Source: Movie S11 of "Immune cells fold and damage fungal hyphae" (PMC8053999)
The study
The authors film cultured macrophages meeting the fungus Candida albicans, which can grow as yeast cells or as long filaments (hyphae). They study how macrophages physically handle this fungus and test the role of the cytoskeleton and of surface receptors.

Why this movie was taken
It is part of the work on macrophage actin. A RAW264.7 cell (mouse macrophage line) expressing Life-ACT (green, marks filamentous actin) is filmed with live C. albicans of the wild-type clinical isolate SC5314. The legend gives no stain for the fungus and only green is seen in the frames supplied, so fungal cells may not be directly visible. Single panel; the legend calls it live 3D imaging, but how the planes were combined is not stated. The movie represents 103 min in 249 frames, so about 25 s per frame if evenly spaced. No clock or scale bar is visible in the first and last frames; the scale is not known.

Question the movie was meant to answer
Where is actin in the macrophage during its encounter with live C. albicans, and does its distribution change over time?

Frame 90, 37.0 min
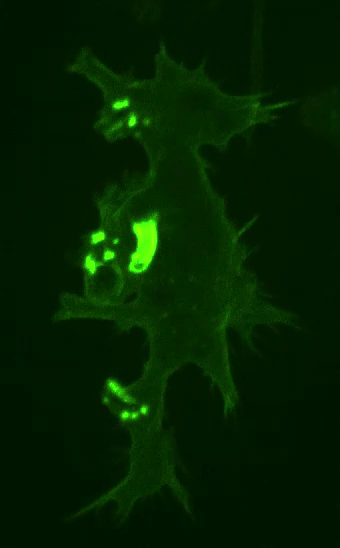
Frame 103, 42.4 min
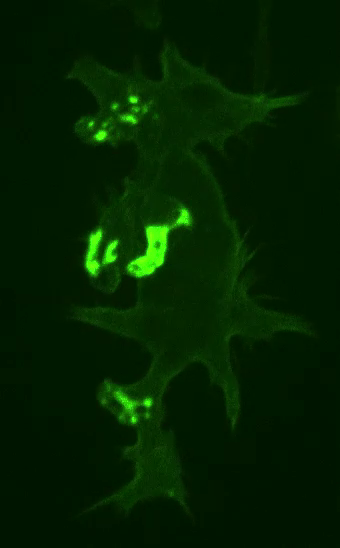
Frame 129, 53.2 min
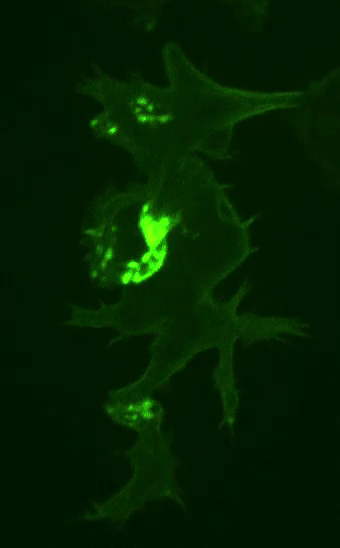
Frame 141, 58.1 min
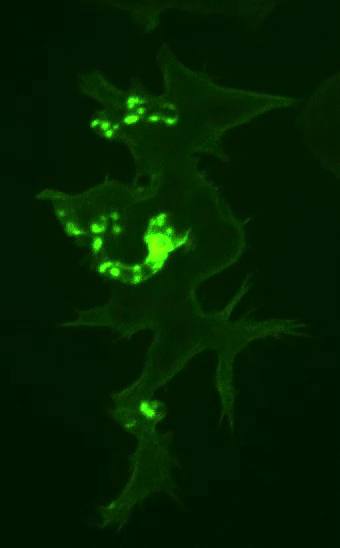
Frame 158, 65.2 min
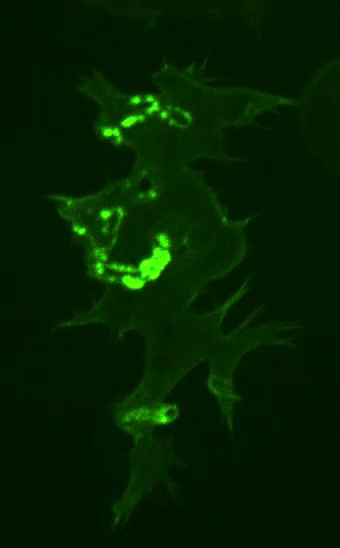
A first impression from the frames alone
The collar may mark the junction between a hypha and its rounded mother yeast. Seen: the block's inner end repeatedly flares, with a hooked tail at 42.4 min and diverging prongs from both corners at 46.9 min. Later a ring with a dark centre recurs there, an actin focus often lies a short distance beyond it (71.4-91.4 min), and a faint round outline is seen beside the ring at 80.6 and 88.0 min and again late. An arc joins the collar toward the focus at 76.4 min. Known: the legend reports persistent actin around a hypha emerging from a mother yeast, and cuffs in other work sit at the narrow neck of phagosomes. Inference: narrow sleeve, collar, then round compartment is the geometry expected where a hypha leaves its mother cell, with flares reaching onto the wider part. A vacuole or macropinosome next to the track is the main alternative.

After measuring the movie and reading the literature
Actin collar may mark hypha-yeast junction
In one filmed macrophage, a bright actin ring sits where a sleeve-like track meets a faint rounded outline, with a second actin spot on the far side; this looks like a fungal filament leaving its mother yeast, but the fungus is not labelled, so that remains an inference.

The test that would settle this, seeing the fungus itself, cannot be run: the movie shows only macrophage actin, in one cell. What follows separates what is seen from what is inferred.

Seen. The inner end of the main actin sleeve flares repeatedly. A dark-centred ring then holds its place there in 47 of 58 frames between 70 and 94 min, but in far fewer before and after, and the detector also finds rings elsewhere on the track. Two rounded outlines lie beyond, not one. The first touches the ring; the second is further in. The second's rim clearly beat all 48 null fits in 10 of 15 chosen frames, and its radius was 13-14 px in the nine usable fits over about 41 min. The separate actin focus sits on the first outline's rim in 44 of 46 frames, but within 5 px of the second in only 26. Bright actin occupied both the collar and focus sites, with the round flanks dark, in 92 of 116 frames; the focus lasted at most 17.9 min without a break.

Inferred. A germ tube leaving its mother yeast at the collar fits this order and the rounded void seen at uptake. I give it about 65%. The identity of the second body is open. Labelled fungi in the paper warn against reading a neck from actin alone: by eye, only 3 of 7 readable yeast-hypha pairs have actin at or near the neck, 2 have it set back, and 2 have it away from the neck. Movie S10 shows a labelled collar at a septum beside a bulb, so a septum next to a swollen segment is a real rival. A visual impression that both bodies flashed with actin at frame 151 was not confirmed by the brightness test on their outer flanks. No cause, curvature or force was tested.

Known already. The legend says actin persists around a hypha emerging from a mother yeast, and the text reports rings at septa. Dictyostelium gathers actin at the neck of budded yeast (PMC3022777), and macrophages build cuffs at the mouths of hyphal phagosomes (PMC5897098). What is left as new is small: the recurring collar-plus-focus arrangement through time in one cell. The finding is best filed as a new case of a known kind, to be checked with a fluorescent strain and z-stacks.

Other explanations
1) Collar at a septum next to a swollen hyphal compartment, about 15%: S10 shows this geometry with label and swelling occurs inside macrophages (PMC11482207); against, swelling was reported after hours and a rounded void is already present at uptake. 2) C1 is a macropinosome or vacuole, about 10%: cell ruffles, rim faint, C1 size measurable in only 3 frames; against, fixed place at the track end. For C2 the stable radius (9 usable frames, about 41 min) argues against a shrinking vacuole but does not exclude a stable one. 3) Neighbouring separate fungal phagosomes, about 10%: this cell takes up several fungi, and the focus is closer to C1 than C2. 4) Display artefact: saturation can fuse nearby actin and biases C1 fits, but does not explain rims above null; negligible for ring and C2.

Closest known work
Nearest: PMC8053999 (source, opened): same movie and legend, labelled fixed cells with actin bands near some mother yeasts; does not specify a collar at the neck in S11. PMC3022777 (opened): Dictyostelium accumulates actin at the concave neck of budded yeast; different phagocyte, no hypha, during uptake. PMC5897098 (opened): actin cuff at the mouth of open tubular phagosomes on hyphae; a different 'neck'. PMC3694848 (opened): cylindrical cuffs on hyphae being ingested. PMC10581180 (opened): actin rings on hyphal phagosomes and folds. PMC11482207 (opened): swollen hyphal compartments. Left as new: only the recurrent collar-plus-focus arrangement in time, in one cell.

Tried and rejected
Unrestricted ring detection fires along the whole track. Two circle-fit schemes did not separate real from null reliably; nulls reached 0.64 and 17.6. The final fit was seeded by eye with frames chosen by eye. C1 radius over time was not usable. An earlier claim that the focus sits on C2's rim and is held over 20 min was withdrawn: it is on C1's rim, and the longest unbroken run is 17.9 min. Brightness did not confirm the flash of both bodies at f150-151. No scale could be set. Searches returned no paper on Candida neck actin among their hits.

